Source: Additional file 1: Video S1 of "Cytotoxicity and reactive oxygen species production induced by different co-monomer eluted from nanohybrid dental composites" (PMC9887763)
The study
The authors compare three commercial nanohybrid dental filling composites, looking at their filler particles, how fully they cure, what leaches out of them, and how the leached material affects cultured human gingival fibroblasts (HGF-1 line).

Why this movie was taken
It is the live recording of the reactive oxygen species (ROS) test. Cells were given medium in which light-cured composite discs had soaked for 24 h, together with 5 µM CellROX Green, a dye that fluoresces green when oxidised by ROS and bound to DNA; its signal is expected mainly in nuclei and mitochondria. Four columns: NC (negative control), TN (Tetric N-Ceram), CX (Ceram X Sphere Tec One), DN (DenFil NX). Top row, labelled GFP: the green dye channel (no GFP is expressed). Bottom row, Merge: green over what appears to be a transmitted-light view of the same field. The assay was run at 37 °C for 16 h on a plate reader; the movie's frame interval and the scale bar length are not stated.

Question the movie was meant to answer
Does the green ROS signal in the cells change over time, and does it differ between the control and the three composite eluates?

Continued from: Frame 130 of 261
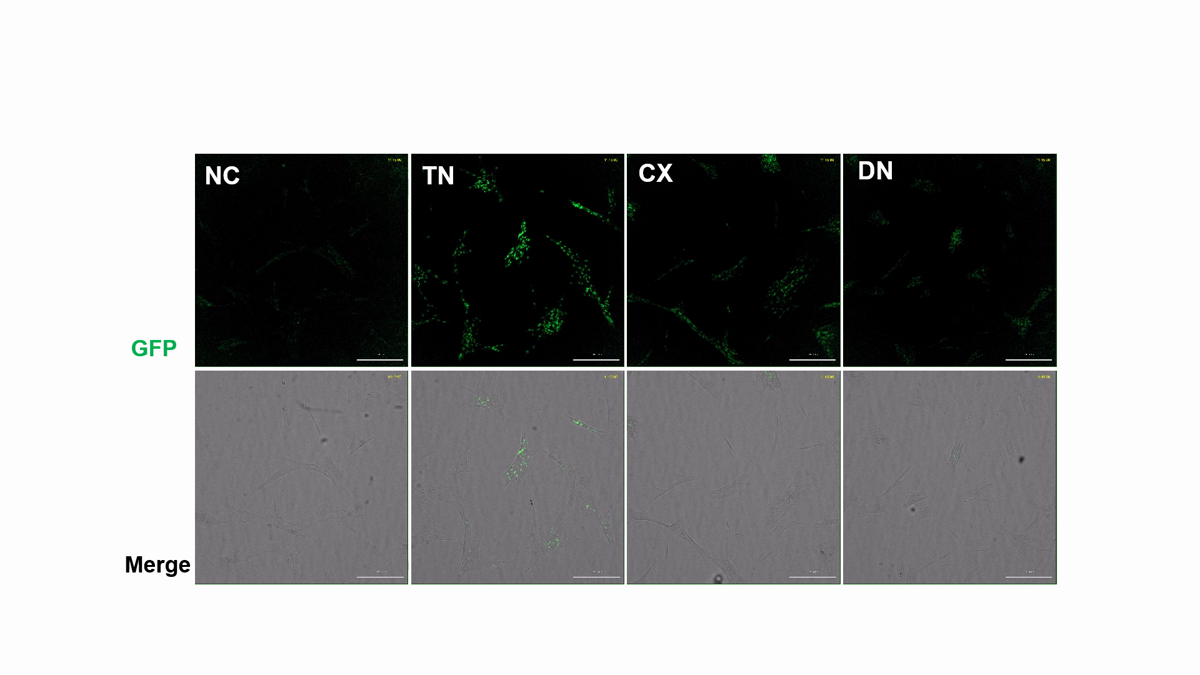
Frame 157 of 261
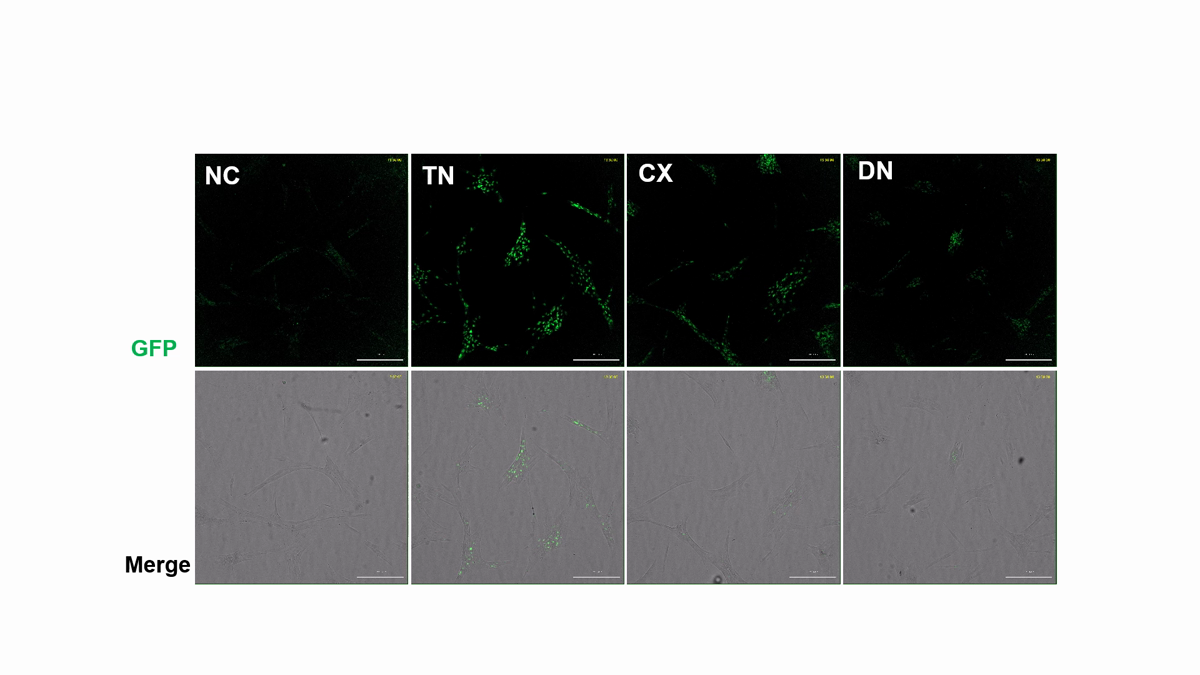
TN fibroblasts are no longer gaining oxidised CellROX as quickly. The central cell and slender cells roughly hold their signal, while the cell near the lower edge adds puncta bright enough to show in the merge. ROS production may be easing as cells raise antioxidant enzymes, an Nrf2-driven response seen in pulp cells given the monomer HEMA (PMC6476051). Dye running low, saturated binding sites or bleaching would also flatten the curve. Because the puncta persist and shift only slightly within each cell, a passing focus change is a less likely cause of them; swollen mitochondria and lysosomes both remain possible.

CX cells are still climbing: the broad cell's fine speckles become brighter, coarser puncta, and the cell at the upper edge becomes as bright as any in TN and shows clearly in the merge. The control's arching cell and its neighbour rise too, by about a quarter, and DN's compact cell gains about a fifth while its neighbours level off. With TN flat and the control still rising, TN's lead persists but begins to narrow. Cells remain attached.

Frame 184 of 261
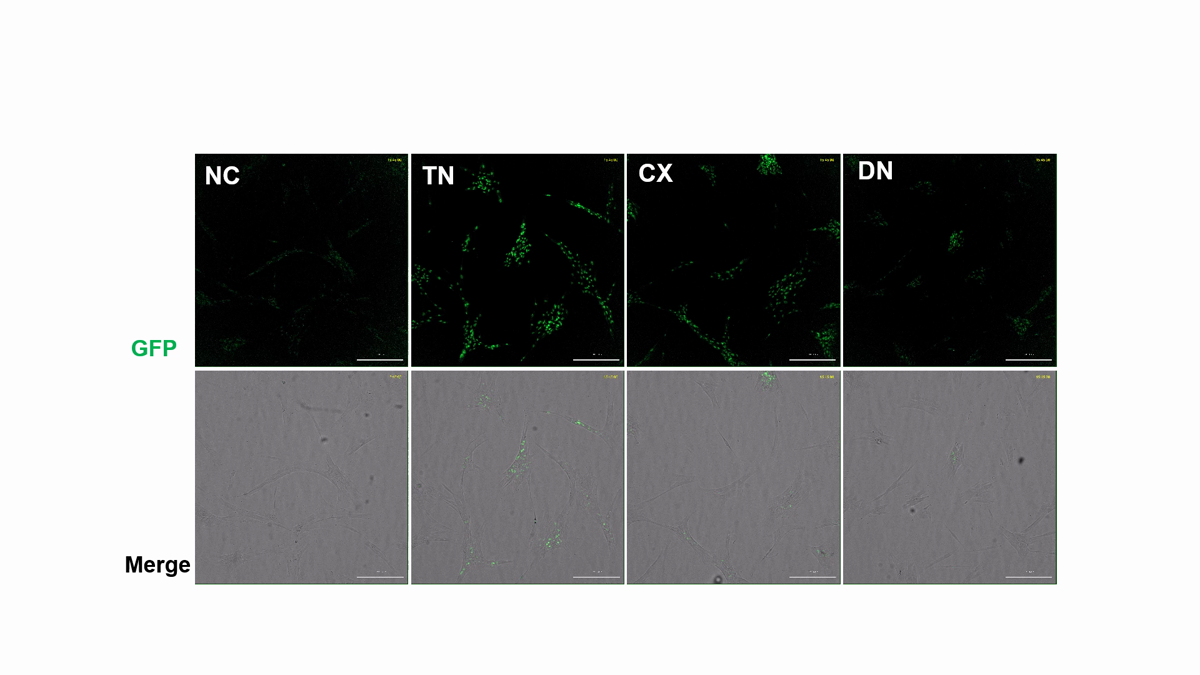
TN fibroblasts have stopped visibly accumulating oxidised CellROX, holding their strong signal or fading slightly. CX splits: its broad cell levels off and dims a little and the long process still edges up in more separate puncta, but the cell at the upper edge keeps climbing, by about a quarter, and is now clearly the brightest cell in any field. It holds its place as it brightens, so it is not simply moving into view.

That one cell shows that unoxidised dye has not run out in the CX well, so most CX cells have probably slowed for their own reasons, such as recovered antioxidant defences, or because bleaching and dye loss now match new oxidation. Plateaus at such different heights also make saturated binding sites a less likely common cause. None of this shows that ROS has fallen, since oxidised dye does not report recovery directly.

DN cells begin to fade, the compact cell included, by roughly a tenth or more, while the control's cells are nearly level and the arching cell now looks beaded too. Puncta in untreated cells mean that their formation does not need an eluate. TN's puncta keep roughly the same territories within each cell, fitting retained organelles, still mitochondria or lysosomes. Cells remain attached and spread.

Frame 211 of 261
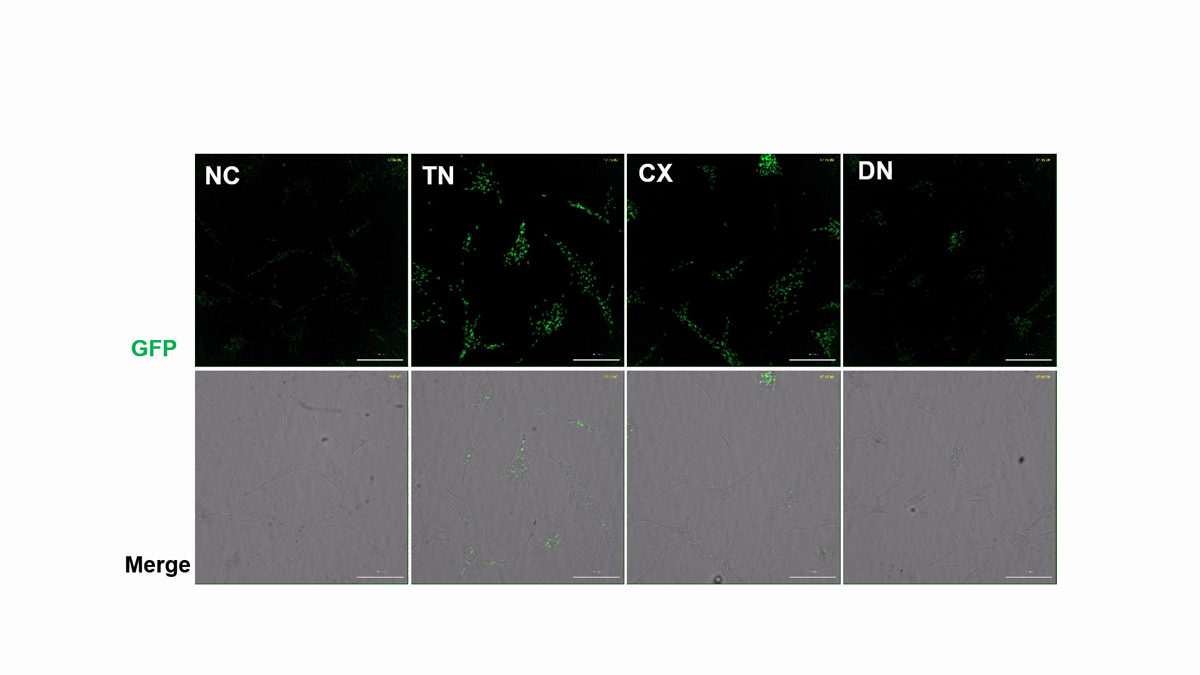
TN fibroblasts hold their plateau of oxidised CellROX, and most CX cells hold theirs: the long process and broad cell are steady. The CX cell at the upper edge still climbs, by more than a quarter, and nears the display's ceiling, so its true rise may be larger. A single cell diverging this far beside level neighbours suggests that its own state matters, perhaps failing antioxidant defence or heavy dye-filled organelles; its position at the field's edge hides the rest of it.

DN cells fade further, including the compact cell, while the control's cells stay level and faint, so DN's flat cells now match the control. If bleaching or dye loss acts similarly in every well, TN, CX and control cells are probably still oxidising enough dye to offset it, and DN's cells are not. The differences are small, however, and focus could contribute.

TN's puncta keep their arrangement within each cell, with only local shifts and uneven changes in brightness. Dye held in slowly moving organelles would do this, but it does not separate mitochondria from lysosomes. Across their fields TN remains strongest, CX intermediate, and DN and the control low. Cells stay spread with their processes intact, so sustained dye oxidation still brings no visible rounding or detachment.

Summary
Gingival fibroblasts continually make ROS and hold them in check with glutathione and antioxidant enzymes. Oxidised CellROX records the balance cumulatively. The movie's own clock advances 15 min per picture, from 0 h at frame 1 to 17 h 15 min at frame 211; later frames repeat the end of the run. In the first two hours dense cell bodies flattened, in the control too, and only a compact DN cell began to brighten. By frame 21 (2 h 15 min) several TN and DN cells were gaining, and by frame 30 (3 h) control cells too, probably through dye loading and ordinary respiration. TN overtook DN by frame 75 (6 h 45 min). From there to frame 130 (11 h 15 min), TN, CX and control cells rose by similar fractions from different levels, while the signal coarsened into puncta. TN levelled off by frame 157 (13 h 30 min) and most CX cells by frame 184 (15 h 45 min), but one CX cell kept climbing to the end and DN faded. The plateau probably means new oxidation was matched by bleaching or dye loss; it does not prove recovery. Leached monomer depleting glutathione could explain TN's lead, but the movie cannot identify it. Cells stayed attached, without widespread rounding.

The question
The movie answers partly. The ROS signal rises over many hours and then largely levels off (frames 1, 21, 48, 130 and 211), and it differs between conditions. TN cells are nearly three times as bright as the control at frames 75 to 130, narrowing to a little over twice by frame 211, across many cells. CX is intermediate, with the brightest single cell of all at its upper edge. DN leads early and stays well above the control from frames 48 to 130, even without its compact cell, but its flat cells match the control by frame 211. One field per condition, few cells, a hazier control background and possible differences in focus or dye loading prevent a firm ranking. Replicate wells and per-cell measurements are needed.

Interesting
1. The signal coarsens into puncta, clearly in TN between frames 103 and 130, then in CX and DN, and more faintly in the control by frames 184 to 211. It does not visibly fill nuclei, although the dye binds DNA. Because untreated cells do it too, eluate cannot be the sole cause; repeated illumination, dye handling in lysosomes or mitochondrial fragmentation could contribute. I am confident of the pattern, unsure of the organelle. Co-imaging with mitochondrial and lysosomal markers plus a nuclear stain would tell.

2. One CX cell keeps accumulating oxidised dye after its neighbours level off (frames 157, 184 and 211). Dye in that well is therefore not exhausted, and cells under the same eluate differ. Confident of the rise, unsure of the cause, since the field's edge cuts the cell off. Following many cells with a viability marker would show whether such cells are failing.

3. Fibroblasts largely keep their territories throughout, including in the control (the arching cell, frames 48 to 211). Eluate therefore cannot be the sole cause; firm adhesion, medium or light exposure may limit migration. Moderately confident, as few cells are visible. Tracking cells without dye or fluorescence excitation would test this.

4. DN rises early, then fades by about a fifth from frame 157 to 211 while control cells stay level. DN's eluate may cause a brief, well-buffered oxidation, or the dye may simply be lost faster there. Low confidence. Adding fresh dye at late times, with a reversible glutathione-redox sensor in parallel, would separate these.

